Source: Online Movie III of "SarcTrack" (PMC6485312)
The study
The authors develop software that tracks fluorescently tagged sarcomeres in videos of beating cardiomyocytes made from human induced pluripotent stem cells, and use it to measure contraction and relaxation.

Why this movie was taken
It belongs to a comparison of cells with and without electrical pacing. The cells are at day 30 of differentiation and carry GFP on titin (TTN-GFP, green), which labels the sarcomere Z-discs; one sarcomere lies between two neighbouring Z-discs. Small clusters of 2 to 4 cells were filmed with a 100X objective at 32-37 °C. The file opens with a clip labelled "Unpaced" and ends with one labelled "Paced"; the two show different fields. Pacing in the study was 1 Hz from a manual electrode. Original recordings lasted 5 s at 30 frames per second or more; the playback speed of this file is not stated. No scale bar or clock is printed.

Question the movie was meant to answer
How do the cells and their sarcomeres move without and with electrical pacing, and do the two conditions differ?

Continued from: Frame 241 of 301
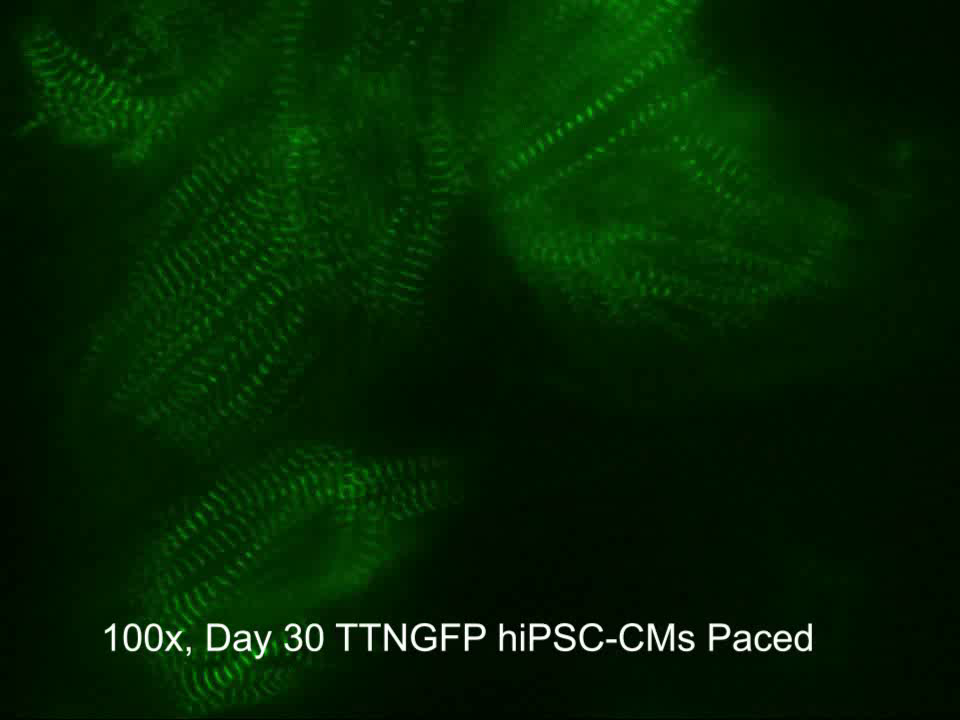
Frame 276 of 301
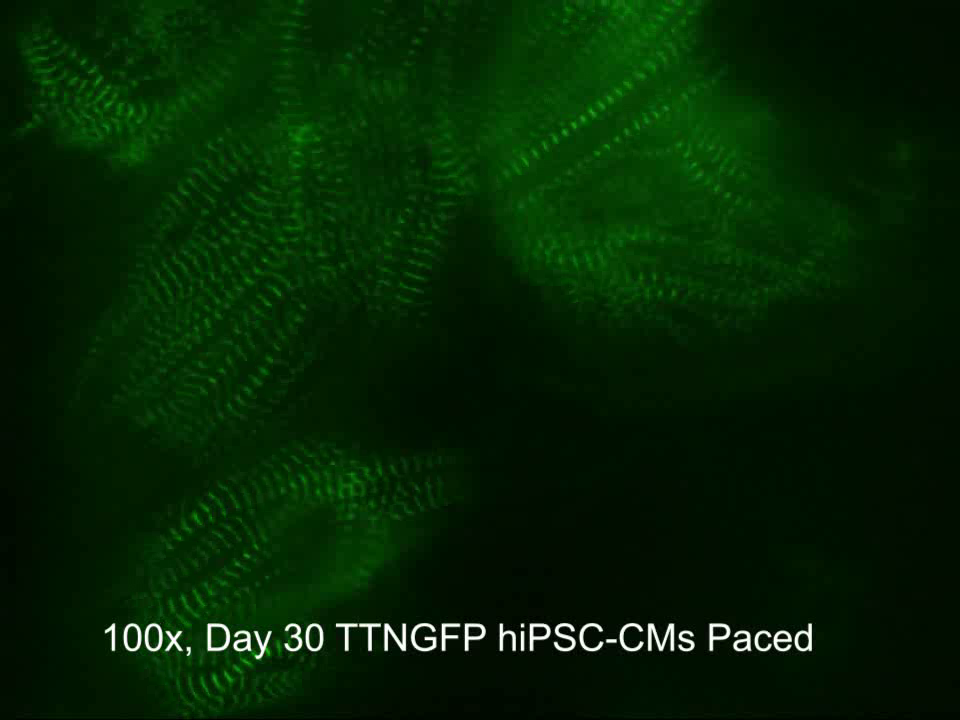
The paced cells relax from their contraction, rest, and begin another one. Resting Z-disc spacing returns over about the first ten frames. As in the previous beat, the elongated cell's upper rows lengthen before the curved cell does and briefly exceed their resting length by a few percent. The repeat makes it more likely that early-relaxing sarcomeres are being stretched by cells or segments that still pull, and less likely that a focus change is responsible.

About 20 quiet frames follow, with constant spacing in every cell, as calcium presumably stays low and titin and the attachments hold length. In the last two or three frames the curved cell's ends move inward again, and its sarcomeres are already about 4% shorter in the current frame; the elongated cell's upper rows and the neighbour are starting too.

The new beat begins about 42 frames after the last. Two nearly equal intervals show a steady rhythm, as expected if regular pulses drive the cells, though a regular spontaneous rhythm would look the same.

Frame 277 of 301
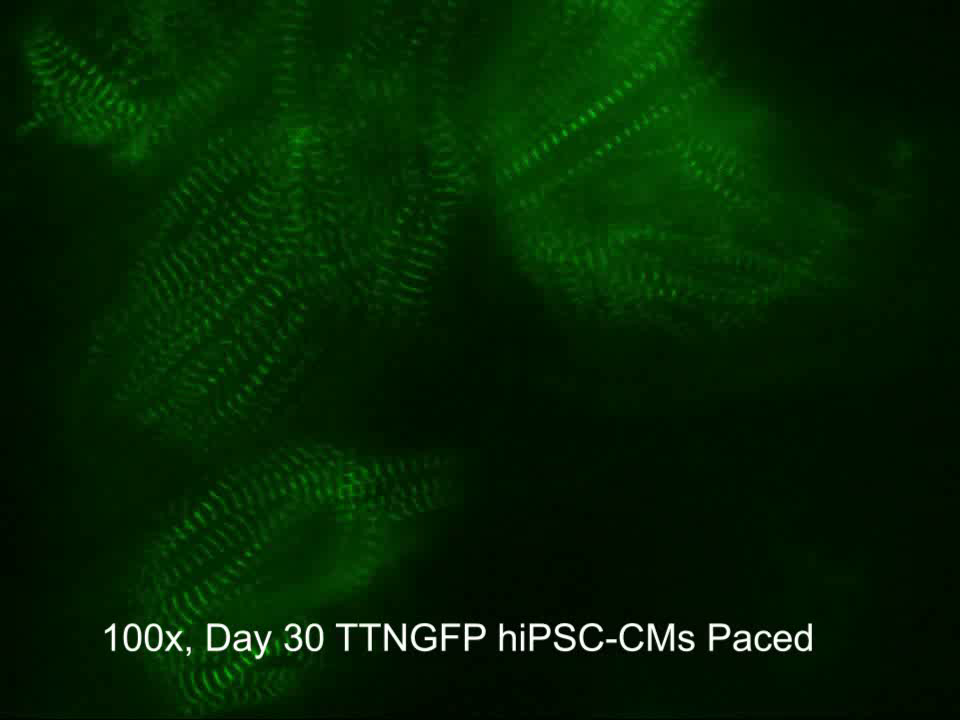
The paced cells are in the fast early phase of a new contraction. Over this single-frame step, sarcomere shortening grows from about 4% to 7% in the curved cell and from about 2% to 5% in the elongated cell's upper rows, and the neighbour across the gap moves with them. Some fine striations also lose definition through compression, but the Z-disc crowding follows the same course as in the earlier beats.

Myosin is presumably pulling on newly exposed actin as calcium rises, against little opposing tension as yet, which would explain why shortening is fastest here. All the visible cells again take part, so this beat, like the earlier ones, behaves as one coordinated event.

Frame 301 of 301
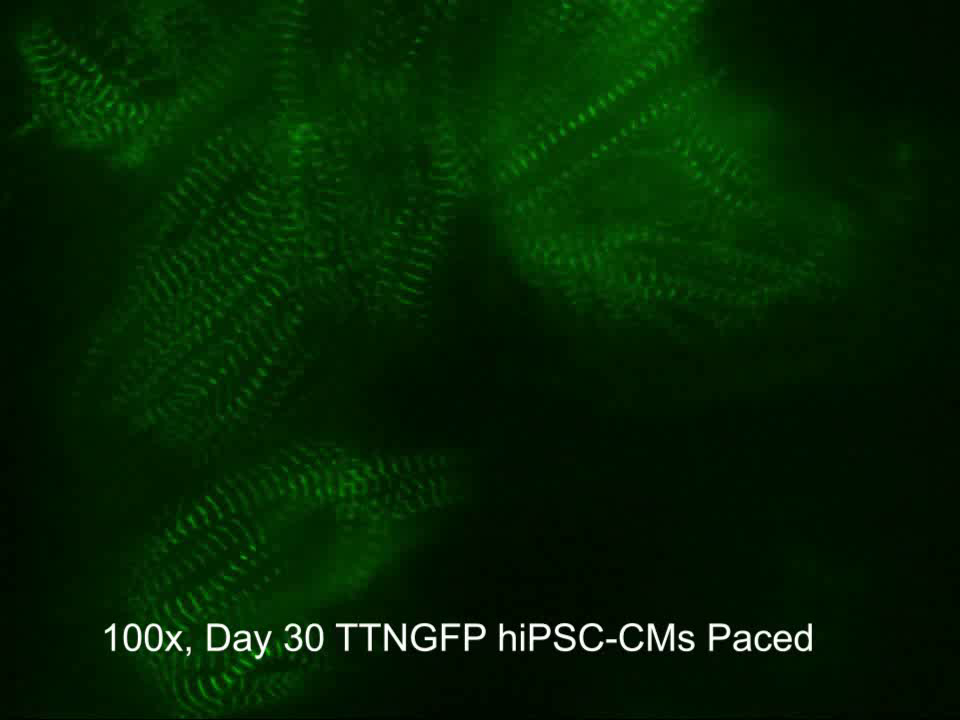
The paced cells complete this contraction and end the clip almost fully relaxed. Shortening deepens to about a tenth in well-aligned rows of the curved and elongated cells. The elongated cell then recovers first, again overshooting its resting length by several percent, and the curved cell follows; by the current frame both are within about 1% of rest. The clip therefore holds three complete beats, plus the end of one already under way when it opened.

The beats are spaced about 42 frames apart and repeat in depth and in order of relaxation. Calcium presumably rises and falls with each, while titin and the attachments restore length.

Unpaced, beats were about 71 frames apart, with a similar greatest shortening and an equally shared start. If playback speed is the same, the paced cells beat about 1.7 times as often, mainly because diastole is about half as long. Different cells were filmed and no pulse is marked, so pacing is the likely but unproven cause.

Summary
These day-30 hiPSC-cardiomyocytes have built striated myofibrils, with TTN-GFP marking their Z-discs. In heart muscle generally, depolarisation raises calcium, myosin shortens the sarcomeres, and calcium removal lets titin and the attachments restore length. Calcium and voltage are not shown here.

The unpaced cluster (frames 1-151) beats twice on its own. Contractions start near frames 22 and 93, about 71 frames apart, and nearly every cell in view begins to shorten within a few frames. Sarcomeres in well-aligned rows shorten by about a tenth; many others shorten less. The cells are relaxed by about 49 and 120 and then rest, including at frame 151.

The paced clip (152-301) shows different cells. They open already contracted and relax by about 170. They then contract three more times, starting near 191, 233 and 275, and relax almost fully by 301. Each beat involves all the visible cells, and the best-aligned rows again shorten by about a tenth.

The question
The movie answers this in part. The clearest difference is rhythm: beats are about 42 frames apart with pacing and about 71 without, so at equal playback speed the paced cells beat about 1.7 times as often. Most of the difference is in the pause, about 20 frames with pacing and about 40 without. Peak shortening in the best-aligned rows is similar, and both groups start each beat as one, so the movie does not show that pacing improves synchrony or strength.

Each clip has about 150 frames, which would be 5 s at 30 frames per second. Real-time playback would then give about 25 beats per minute unpaced and 43 paced, short of the 60 expected at 1 Hz. Slowed playback, a recording made at about 42 frames per second, or a rhythm that did not follow 1 Hz could each explain this. Only one unpaced interval was recorded, the cells differ and no pulse is marked, so capture and its effect are likely but unproven.

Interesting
First, sarcomeres do not relax together. In each paced beat that starts within the clip, the elongated cell's upper rows lengthen first and for a few frames exceed resting length by several percent while the curved cell is still short (near frames 206, 247 and 291). Some rows of the unpaced rounded cell do the same near 39 and 110. I am fairly sure of the pattern; the likely cause is that sarcomeres which let go early are stretched by others still pulling. Similar overextension at the end of contraction, commoner on stiffer substrates, is described in other hiPSC-cardiomyocytes [PMC13574337]. Tracking single sarcomeres on soft and stiff gels with calcium imaging would test this here.

Second, beside its barred rows the unpaced upper cell has a field of TTN-GFP dots that hardly moves during a beat (compare frames 20 and 25). The dots could be immature Z-bodies still assembling, or narrow or tilted myofibrils. I am sure of the pattern and unsure of its meaning. Z-stacks, alpha-actinin and myosin co-staining, and imaging over days would tell.

Third, myofibrils converge in a ring above a dark, probably nuclear, space in the unpaced cluster, and its Z-discs shift by up to about half a sarcomere in a beat. The ring may balance forces or load the nucleus. This is speculative. A nuclear marker would show whether the nucleus deforms with each beat, and disrupting LINC-complex coupling would test force transfer.

